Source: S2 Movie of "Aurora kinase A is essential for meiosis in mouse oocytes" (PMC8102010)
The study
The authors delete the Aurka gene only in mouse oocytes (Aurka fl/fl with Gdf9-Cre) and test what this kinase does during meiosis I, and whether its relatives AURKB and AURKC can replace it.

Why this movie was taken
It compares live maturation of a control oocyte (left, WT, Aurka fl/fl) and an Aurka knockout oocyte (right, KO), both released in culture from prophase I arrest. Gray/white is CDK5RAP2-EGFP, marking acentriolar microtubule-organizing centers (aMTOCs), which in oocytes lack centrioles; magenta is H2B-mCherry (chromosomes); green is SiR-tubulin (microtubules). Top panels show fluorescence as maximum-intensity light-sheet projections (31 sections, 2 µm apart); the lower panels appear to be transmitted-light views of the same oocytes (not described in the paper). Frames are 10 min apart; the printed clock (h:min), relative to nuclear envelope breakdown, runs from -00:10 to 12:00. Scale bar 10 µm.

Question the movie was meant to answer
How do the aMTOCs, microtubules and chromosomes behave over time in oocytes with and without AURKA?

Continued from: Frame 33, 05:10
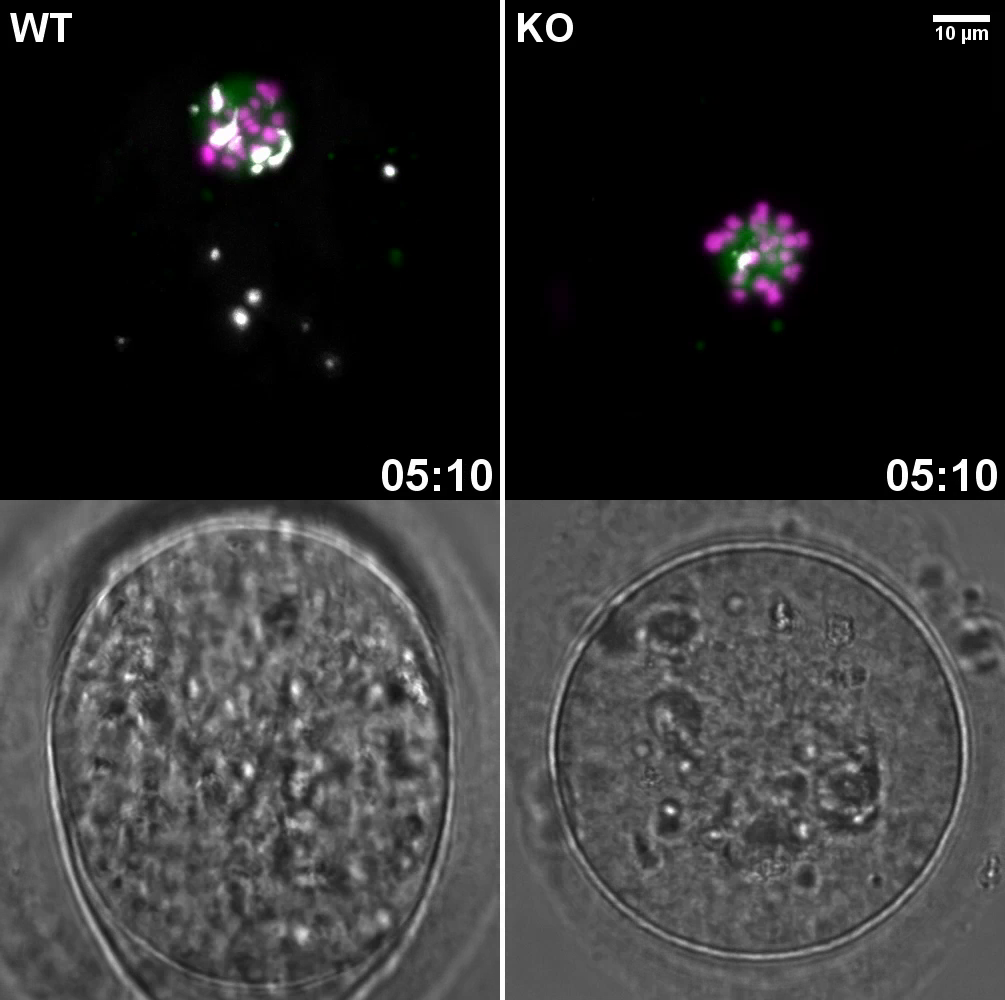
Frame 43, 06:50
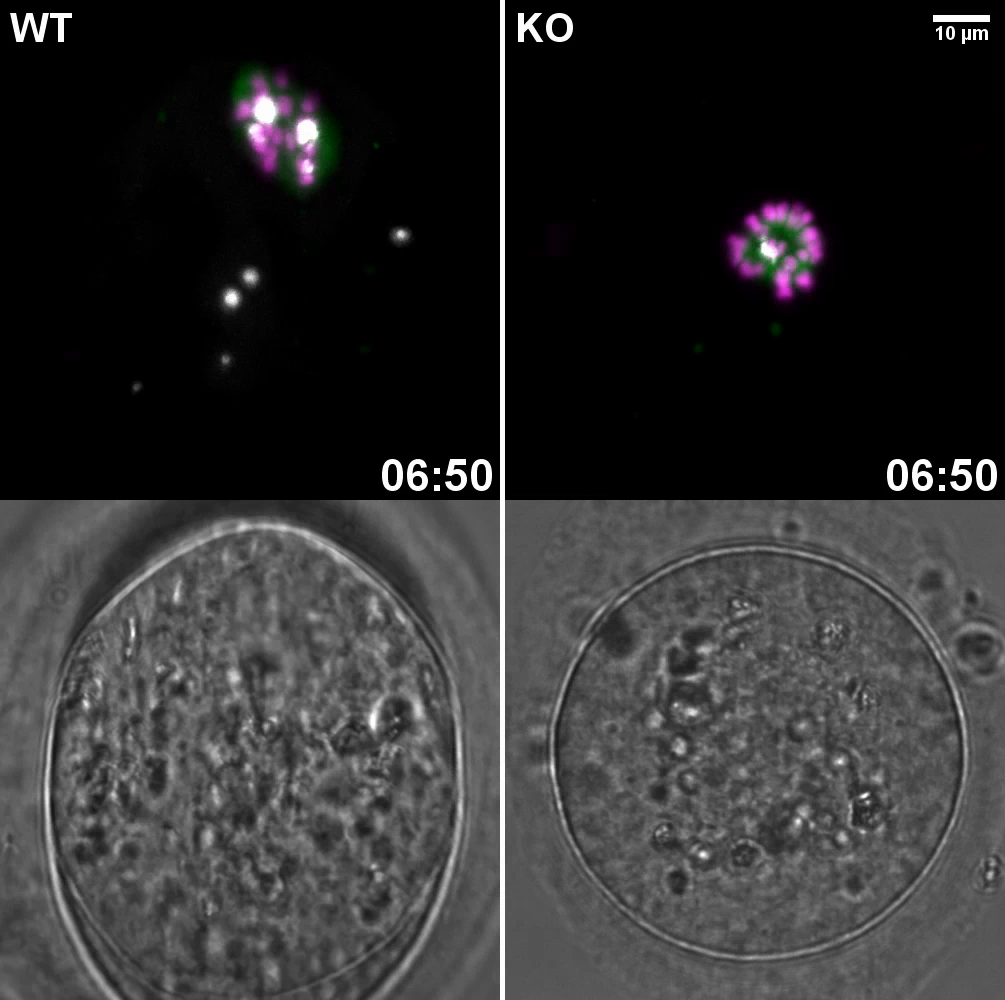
The control's aMTOC material is condensing into two dominant, round bodies, probably by dynein-driven gathering and fusion. The bars and arcs gather into two clusters by 05:30 and compact by 06:00; the two bodies then lie about 8-10 µm apart, with only small foci left. The spindle's outline lengthens again, from about 18 to 27 µm by 06:20, supporting tilt rather than collapse at 05:10. The bodies lie well inside the microtubule ends, on a line about 25° off the spindle's long axis. Because the spindle is seen near full length, foreshortening alone is unlikely to explain this, so they are probably not yet at the tips. Spindle and bodies turn together; no clear plate or separation of homologs is visible. The cytoplasmic aMTOC nearest the spindle disappears by 06:00, through capture or merging with its neighbour.

In the knockout, chromosomes settle into a more even rosette, about 17 µm across, around a barely changed microtubule mass. Its aMTOC remains one dominant, off-centre body, with small foci seen now and then within 5 µm of it. This favours rejoining over a lasting split. Without AURKA, chromosomes can be arranged around microtubules, but no second pole forms.

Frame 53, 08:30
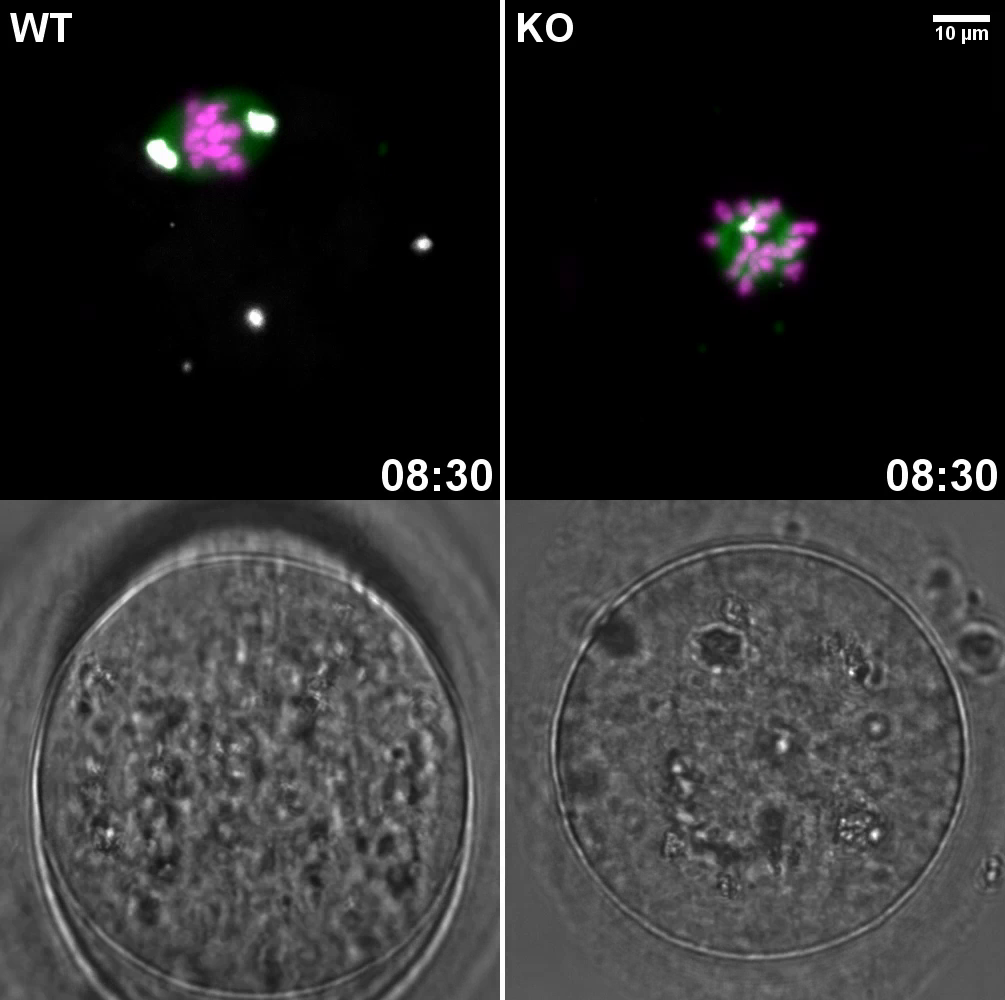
The control has a bipolar spindle with aMTOC poles and chromosomes gathered between them. Its two CDK5RAP2 bodies nearly overlap within a round chromosome array at 07:40, then separate to about 18 µm apart near the tips of a 24 µm spindle by 08:30. The round array matches the width of the later belt, so the 07:40 view was probably end-on and much of this change is the spindle turning side-on. At 06:20-06:50, however, the spindle looked at least as long with its bodies only 8-10 µm apart, so they have probably also moved toward the tips. Chromosomes form a belt about 10 µm deep, a loose metaphase-like alignment; homologs have not separated. One cytoplasmic aMTOC leaves its neighbour after 07:40; by 07:50 a bright body sits at the spindle edge, about 15 µm away, then joins one pole. This supports late capture, probably dynein-driven.

In the knockout, the rosette loosens to about 20 µm across, with chromosomes also over its centre, as the microtubule mass expands modestly. Its main aMTOC moves toward one edge, and a tiny CDK5RAP2 focus lies about 10 µm away across the mass at 08:00-08:10. So small a fragment organizes no visible second pole: continued microtubule growth rearranges chromosomes without establishing bipolarity.

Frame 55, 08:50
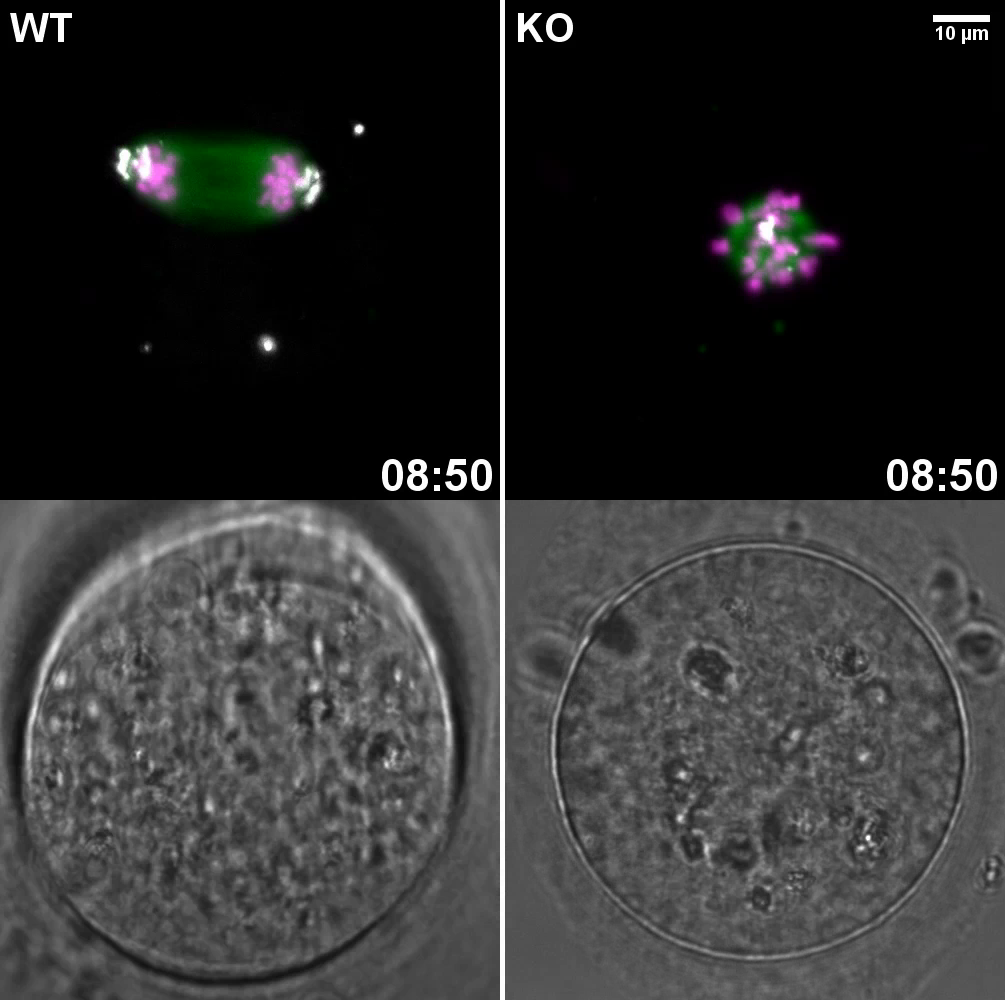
The control oocyte enters anaphase I: its homologs separate between 08:40 and 08:50, probably after APC/C activates separase and the cohesin along chromosome arms is cut. The chromosomes tighten into a barrel by 08:40, then form two groups about 23 µm apart. Each group ends about 5 µm from its pole, and the poles move from about 22 to 33 µm apart. Movement toward the poles and spindle elongation thus both contribute, with elongation probably driven by sliding in the microtubule-filled midzone. The compact pole bodies also break into clusters of small foci, perhaps as falling CDK1 activity loosens the material and microtubules pull on it. Cytoplasmic aMTOCs shift in different directions, suggesting cytoplasmic flow or rotation. No polar body is visible yet.

In the knockout, homologs do not segregate. Chromosomes still surround a rounded microtubule mass with one main, slightly broader aMTOC. Without opposed poles, stable tension is unlikely, so the spindle checkpoint may be delaying anaphase, though this movie cannot test that.

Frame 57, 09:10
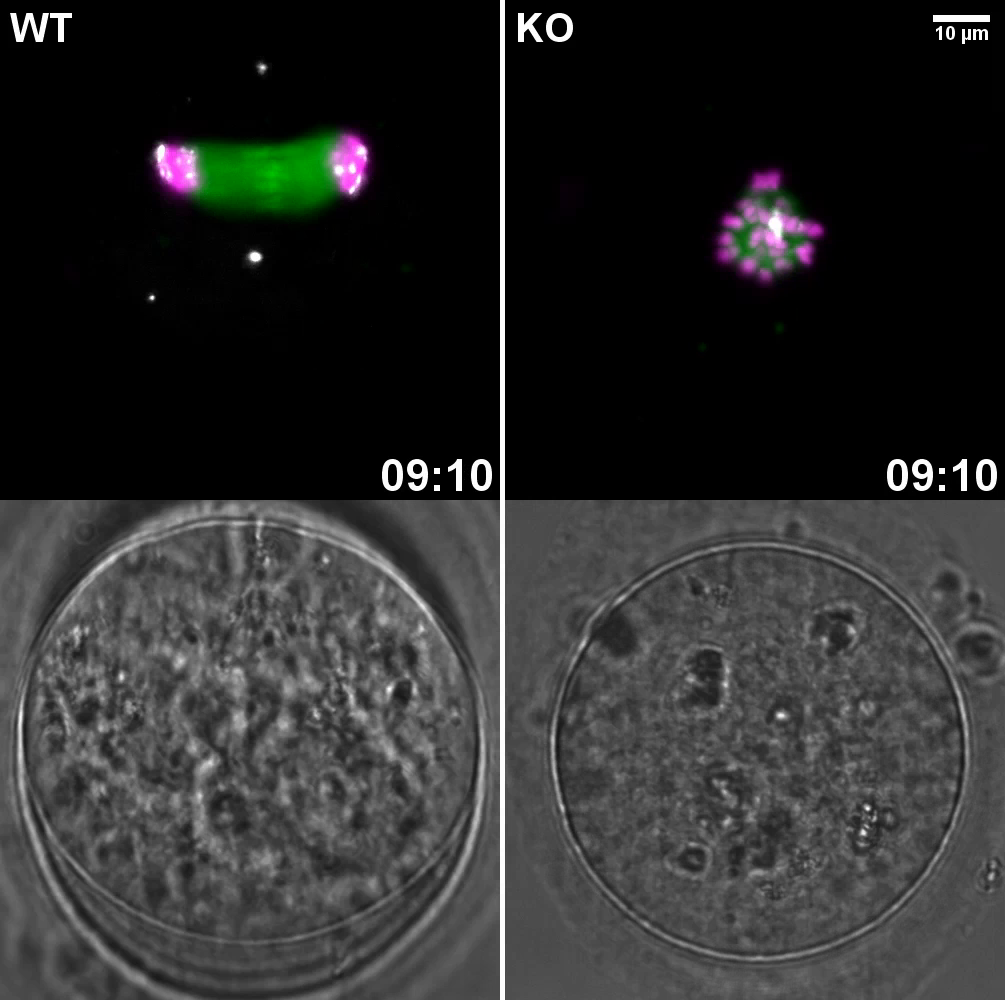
The control oocyte completes anaphase chromosome-to-pole movement. The homolog groups move from about 23 to 28 µm apart by 09:00 and 30 µm by 09:10, slowing as they arrive, while the pole-to-pole length grows only slightly (about 35 to 37 µm). Shortening of kinetochore-attached microtubules probably dominates now, in contrast to the combined movement by 08:50. The chromosomes pack into tight caps, and CDK5RAP2 becomes smaller foci scattered over them. The spindle narrows and its midzone SiR-tubulin brightens, with a striated centre by 09:10, consistent with antiparallel bundling by PRC1 and kinesins before cytokinesis. The oocyte outline also broadens along the spindle axis, perhaps early cortical reshaping, although rotation could contribute. No polar body is visible.

In the knockout, chromosomes rearrange around the same microtubule mass, with one group protruding by 09:10, but they do not segregate. Its aMTOC stretches slightly and stays one main cluster, so it provides no opposing pole.

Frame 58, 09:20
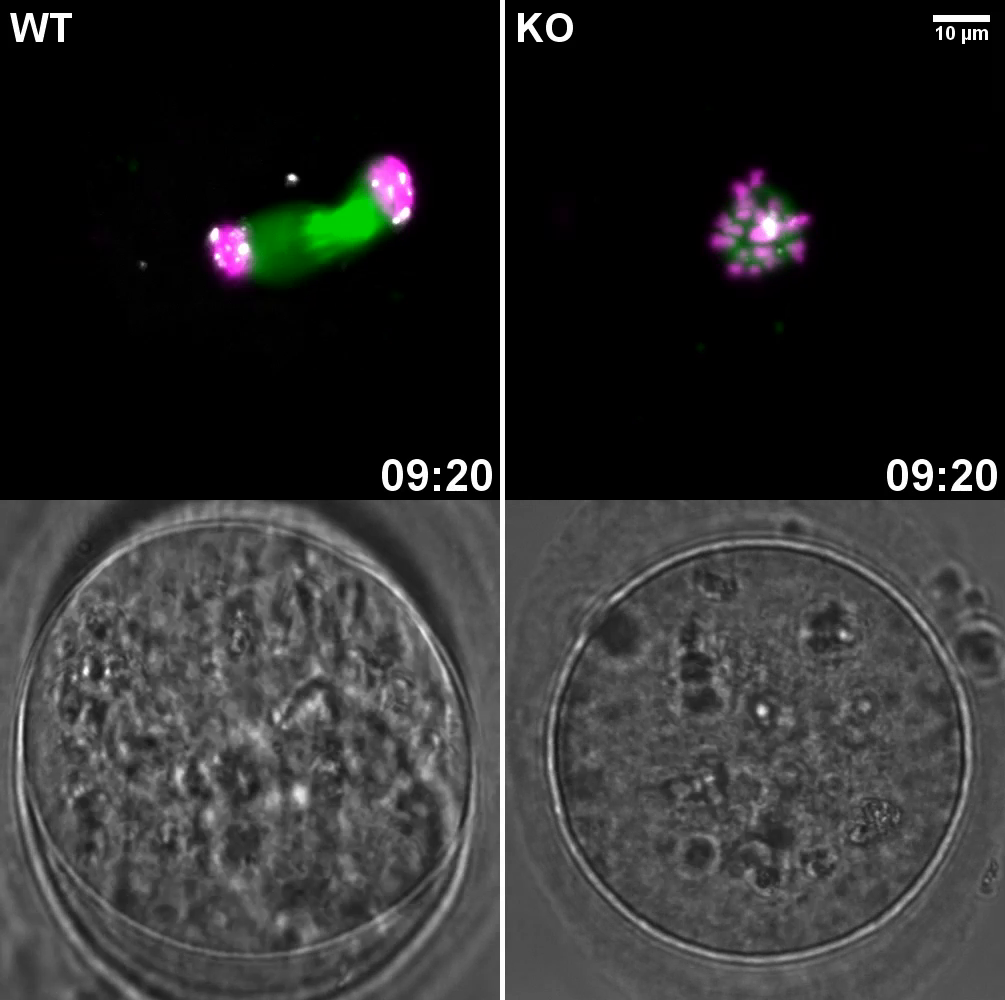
The control oocyte is probably starting cytokinesis: its central spindle, even and straight at 09:10, is now bent and squeezed on one side. The homolog groups stay about 30 µm apart, so anaphase separation has essentially ended. SiR-tubulin now concentrates in a bundle about 8 µm wide, roughly 11 µm from one group and 20 µm from the other, whose half remains broad and dimmer. This fits an actomyosin furrow closing around the midzone near the more peripheral homologs, which would become the polar body set. Neither furrow nor polar body is clear in transmitted light, so the inference rests on the microtubules. The inner homolog group shifts about 18 µm and the peripheral one about 9 µm, so the spindle turns, probably with the oocyte or flowing cytoplasm.

In the knockout, the chromosomes still surround a single microtubule mass. The protruding group lies closer in and the aMTOC rounds up again, so the 09:10 stretch was transient rather than the start of pole separation.

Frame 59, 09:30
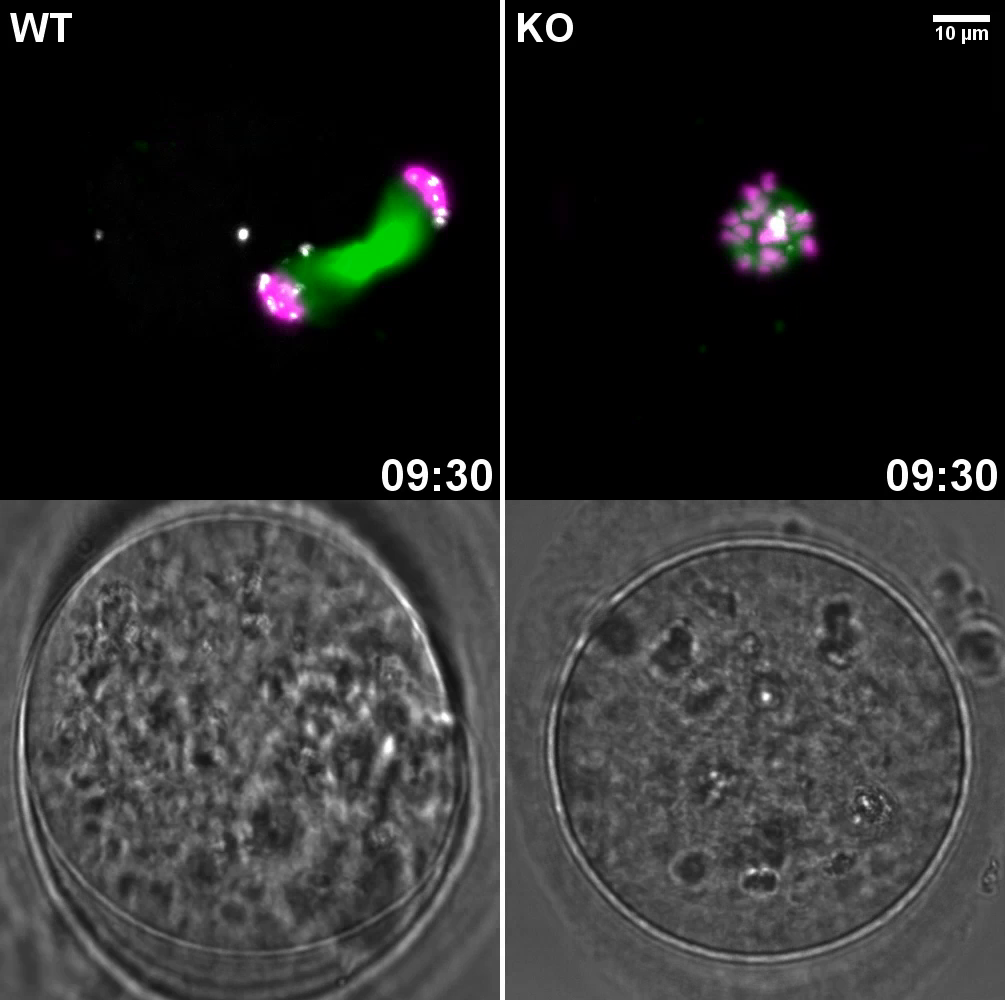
The control oocyte continues probable cytokinesis, its central spindle persisting as a dense microtubule bundle between separated homologs. The groups are about 32 µm apart, little more than before, but the spindle turns: the inner group shifts about 12 µm and the peripheral one about 6 µm, toward the cortex. The waist is about 7 µm wide, only slightly narrower than at 09:20, and now lies closer to the middle of the spindle, so constriction is slow in this interval. The peripheral homologs flatten into a thin crescent facing the cortex, perhaps pressed against it. Transmitted light now shows a local notch in the oocyte edge beside them and a bright internal streak near the midzone. This supports cortical reshaping by actomyosin, but no closed polar body is visible. A CDK5RAP2 focus now sits on the inner half-spindle, either shed from that pole or captured from the cytoplasm.

In the knockout, the chromosomes keep their rosette, about 17 µm across, around one main aMTOC, still with no segregation.

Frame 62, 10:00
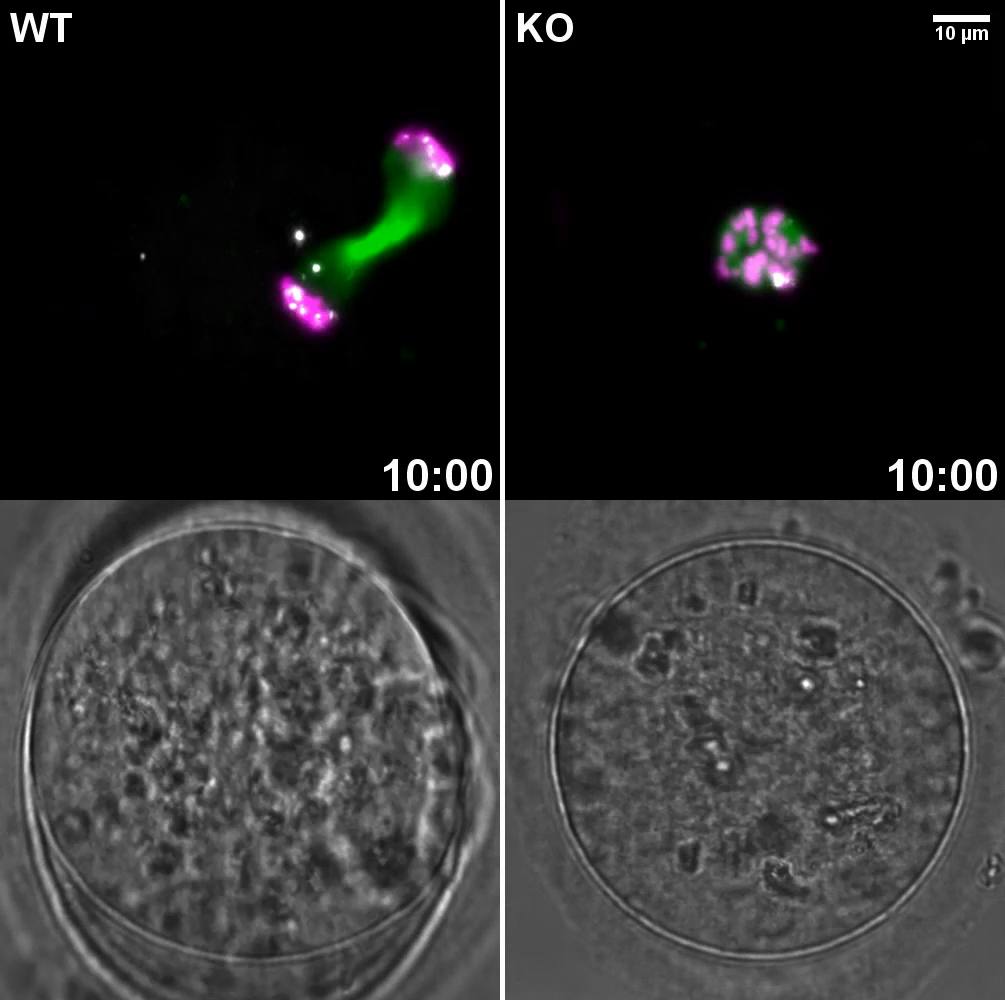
The control oocyte goes further into probable cytokinesis: its central spindle is now pinched into a slender bundle, narrowing steadily from about 7 to 4.5 µm, with wider, dimmer microtubules on either side. This is consistent with an actomyosin ring compacting midzone microtubules toward a midbody. The waist, nearer the peripheral set at 09:20, now lies near the middle or slightly toward the inner homologs; the furrow and midzone may have shifted along the spindle, or the viewing angle has changed. The homologs stay about 32-34 µm apart, and the inner group flattens into a plate. Transmitted light shows a bright boundary inside the nearby cortex, possibly polar body membrane, but no separate polar body is certain. Cytoplasmic aMTOCs drift with the inner pole, suggesting shared rotation or flow; the half-spindle focus moves closer to the inner homologs, perhaps by dynein.

In the knockout, the single large aMTOC shifts from the rosette's centre to its rim, mostly by 09:50, as chromosomes rearrange. This could be rotation of the whole mass; no second pole or segregation follows.

